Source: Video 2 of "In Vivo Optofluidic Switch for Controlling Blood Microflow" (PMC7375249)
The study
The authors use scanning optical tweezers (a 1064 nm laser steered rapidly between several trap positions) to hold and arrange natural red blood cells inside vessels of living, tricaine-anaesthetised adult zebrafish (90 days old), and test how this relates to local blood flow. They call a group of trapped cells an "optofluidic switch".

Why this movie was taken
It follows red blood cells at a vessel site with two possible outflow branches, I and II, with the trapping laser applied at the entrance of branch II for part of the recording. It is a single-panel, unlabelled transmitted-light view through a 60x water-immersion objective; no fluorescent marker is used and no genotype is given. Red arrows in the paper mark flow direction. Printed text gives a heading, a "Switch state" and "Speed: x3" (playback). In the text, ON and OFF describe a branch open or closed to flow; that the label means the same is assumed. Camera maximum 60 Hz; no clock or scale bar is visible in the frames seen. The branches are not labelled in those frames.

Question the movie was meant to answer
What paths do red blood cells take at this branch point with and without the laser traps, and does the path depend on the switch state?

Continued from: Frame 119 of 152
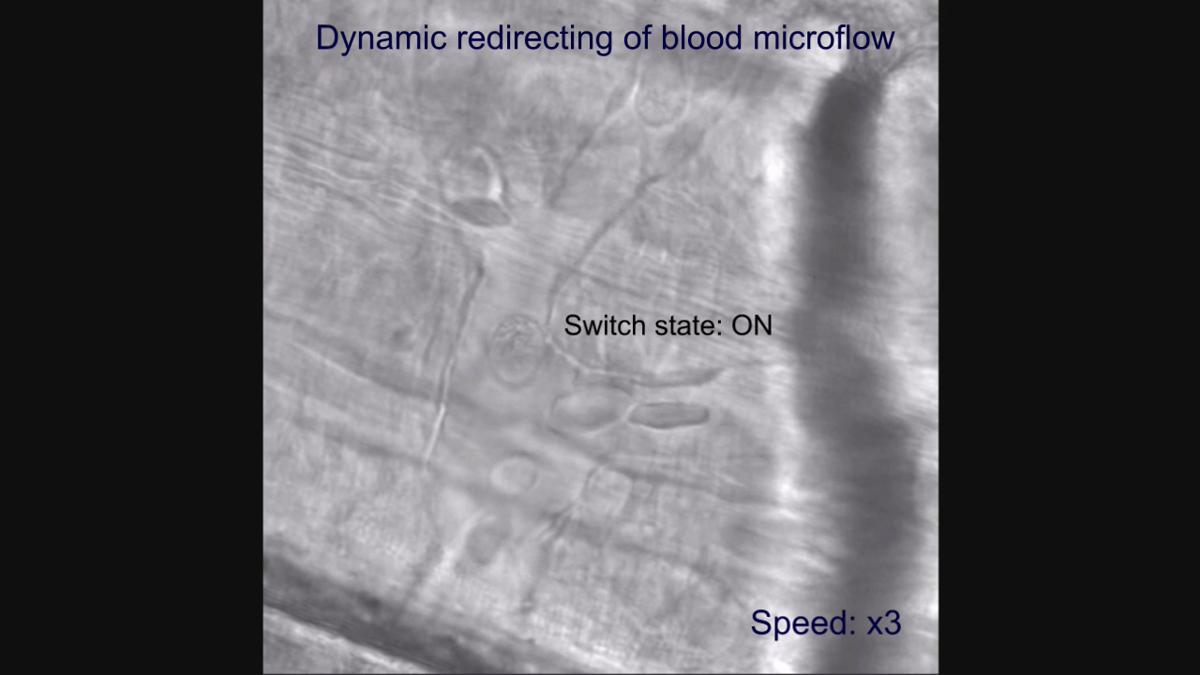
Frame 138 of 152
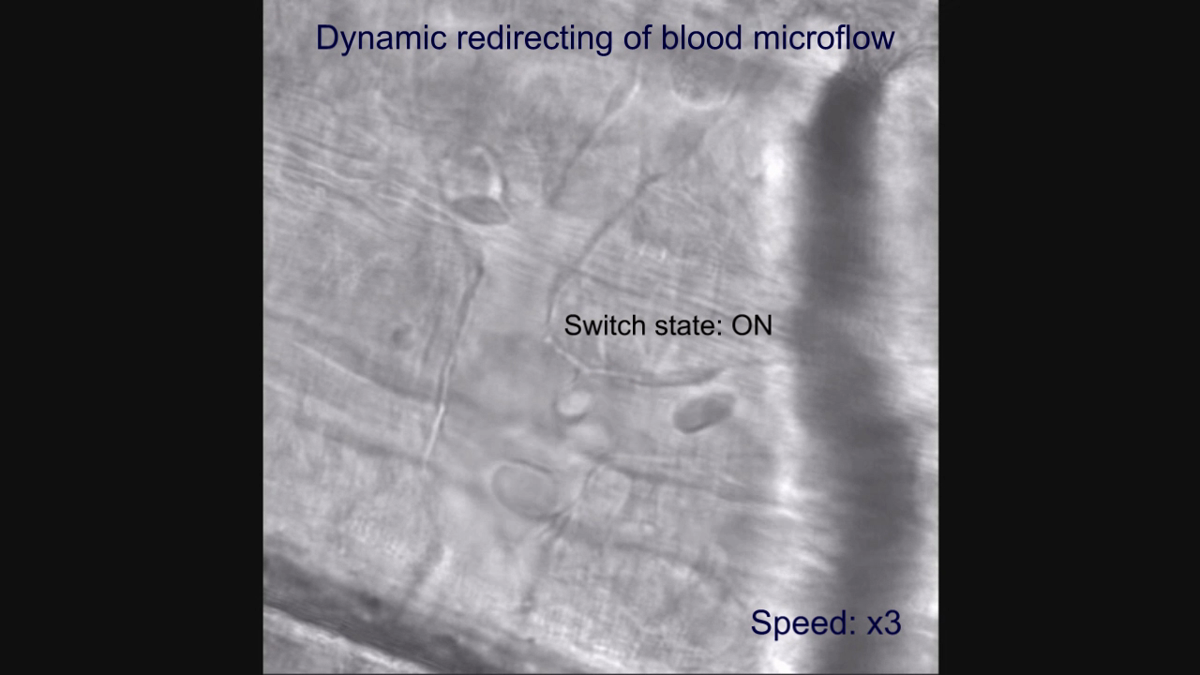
The side branch is the main route for red cells under ON, but the straight branch still carries some flow. The two cells already in the side branch pass downstream, others follow, and by the end a dark oval cell is well along it, with another large oval behind in the parent vessel.

The granular cell I described as stopped at the straight branch's mouth moves deeper into it, then leaves that stretch by the open downstream outlet, where a granular cell reappears at once. Its stop was only a pause, so flow there is weak rather than halted, and the red cell still wedged at the other outlet offers no way through.

An elongated red cell lingers just inside the side branch before it is carried downstream. As it goes, a slender cell that has come up the parent vessel swings past the straight branch's mouth and settles at the dividing wall, where it turns nearly end-on as a small, compact profile. Others get past it. In mammalian microvessels, too, red cells linger at the apex of a fork, where they slow and touch the wall (PMC13351919). This one, like the wall cell at the start, need not be optically held.

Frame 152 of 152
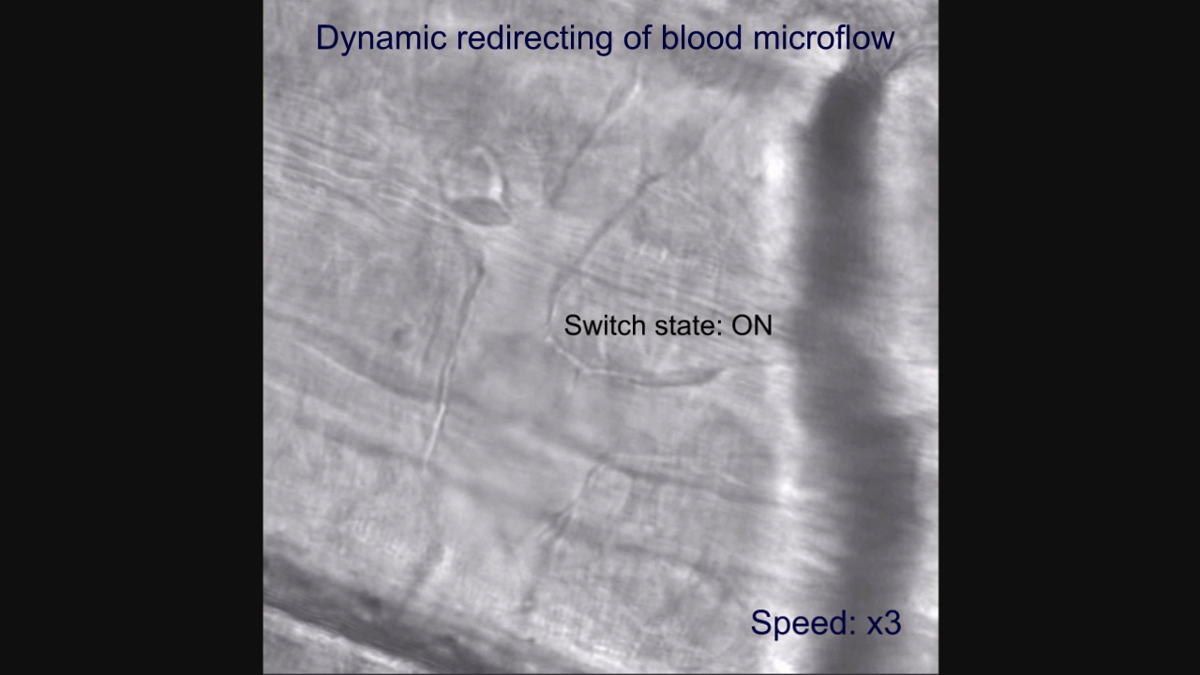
The fork sheds its last visible red cells through the side branch and then empties. The dark oval clears first, and the large oval from the parent vessel is most simply the broad cell seen next in that branch. The small profile at the dividing wall then comes loose, slips just inside the entrance and is most simply the faint cell next seen moving down the branch to the pigment. It had therefore only paused there, and it too left by the side branch. No plug or adherent cell remains at the opening.

With no further arrivals in the parent vessel, the closing quiet is probably a supply gap; plasma flow cannot be judged. A dark cell still passes along the crossing route, so circulation nearby continues. The red cell wedged at the straight branch's blocked outlet has outlasted the switch from OFF to ON, marking a natural obstruction.

Overall, cells went mainly sideways under ON, straight ahead while OFF held the plug, and mainly sideways again after release. That supports reversible, trap-driven redirection, but it is one cycle, with fluctuating supply and granular cells as possible contributors.

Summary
Blood reaches this fork through one parent vessel. Pressure difference and resistance set how it divides, and single cells are large enough to obstruct a branch. The frames carry no clock, so times are frame numbers.

Under ON (frames 1–31), followed cells turned into the side branch, while one round cell idled in the straight branch and another stood at the dividing wall. OFF ran from frame 32 to 108. By frame 38 a textured cell and an oval red cell had stopped at the side branch's entrance, and with the wall cell they formed a plug that held until ON returned. At first the parent vessel nearly stagnated: a red cell crawled about a sixth of its length per frame (frames 59–63). Then a granular cell and a train of red cells arrived, the idle round cell gave way (frames 67–68), and cells used the straight branch in irregular trains until about frame 103. ON returned at frame 109. The plug broke up over frames 110–113, and the side branch again became the main route before supply lapsed after frame 142. Blocking one outlet probably left more pressure to drive the other. Separate traffic probably belonged to a crossing vessel.

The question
Partly answered. Cells mainly took the side branch, probably branch II, under ON (frames 1–30 and 110–142), and the straight branch, probably branch I, while OFF held the plug (frames 68–103). Path therefore followed switch state, but with a long delay: few cells arrived at first, and the straight branch began with a parked cell in it. Prompt release (frames 109–113) favours optical holding over jamming.

The laser itself is not visible, so equating OFF with trapping is inferred from the label, outline and halted cells. The paper's companion video fits: at another fork, cells cluster inside a similar outline under OFF and are absent from it under ON. The straight branch still passed granular cells under the second ON. With one cycle, fluctuating supply and a bulky cell that may have cleared the straight branch, trap-driven redirection is well supported but not proven.

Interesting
1. The displaced round cell most simply moved into one outlet of the straight branch, and a red cell then turned crosswise at its mouth (frames 68–80) and stayed through frame 152. The diversion may thus have left a lasting obstruction. Its persistence is clear, but that outlet was never seen to carry cells through, so it may have been closed already. Longer recordings with repeated cycles and tracer beads in the plasma would show this.

2. Granular, rounded cells recur: one in the plug, one reaching the idle round cell just before it moved (frames 66–68), then lingering at the open outlet until about frame 79, and two more around the return to ON (frames 104–128). They may be leukocytes, whose bulk and wall contact would slow them and raise resistance. I am moderately confident of their identity and less so of their role. Neutrophil, macrophage or thrombocyte reporter lines, alongside a red-cell reporter, would test it.

3. Red cells lingered at the dividing wall without lasting attachment. The first stayed from frame 1 to about 116, pivoting, then left by the side branch; a second did the same more briefly (frames 130–142). Red cells also linger at the apex of mammalian microvascular forks (PMC13351919). Low velocity where streams part could explain this, as could weak adhesion; the traps may have helped hold the first cell during OFF. I favour low velocity, moderately. Laser-free, high-speed velocity maps and adhesion blockade would separate these.

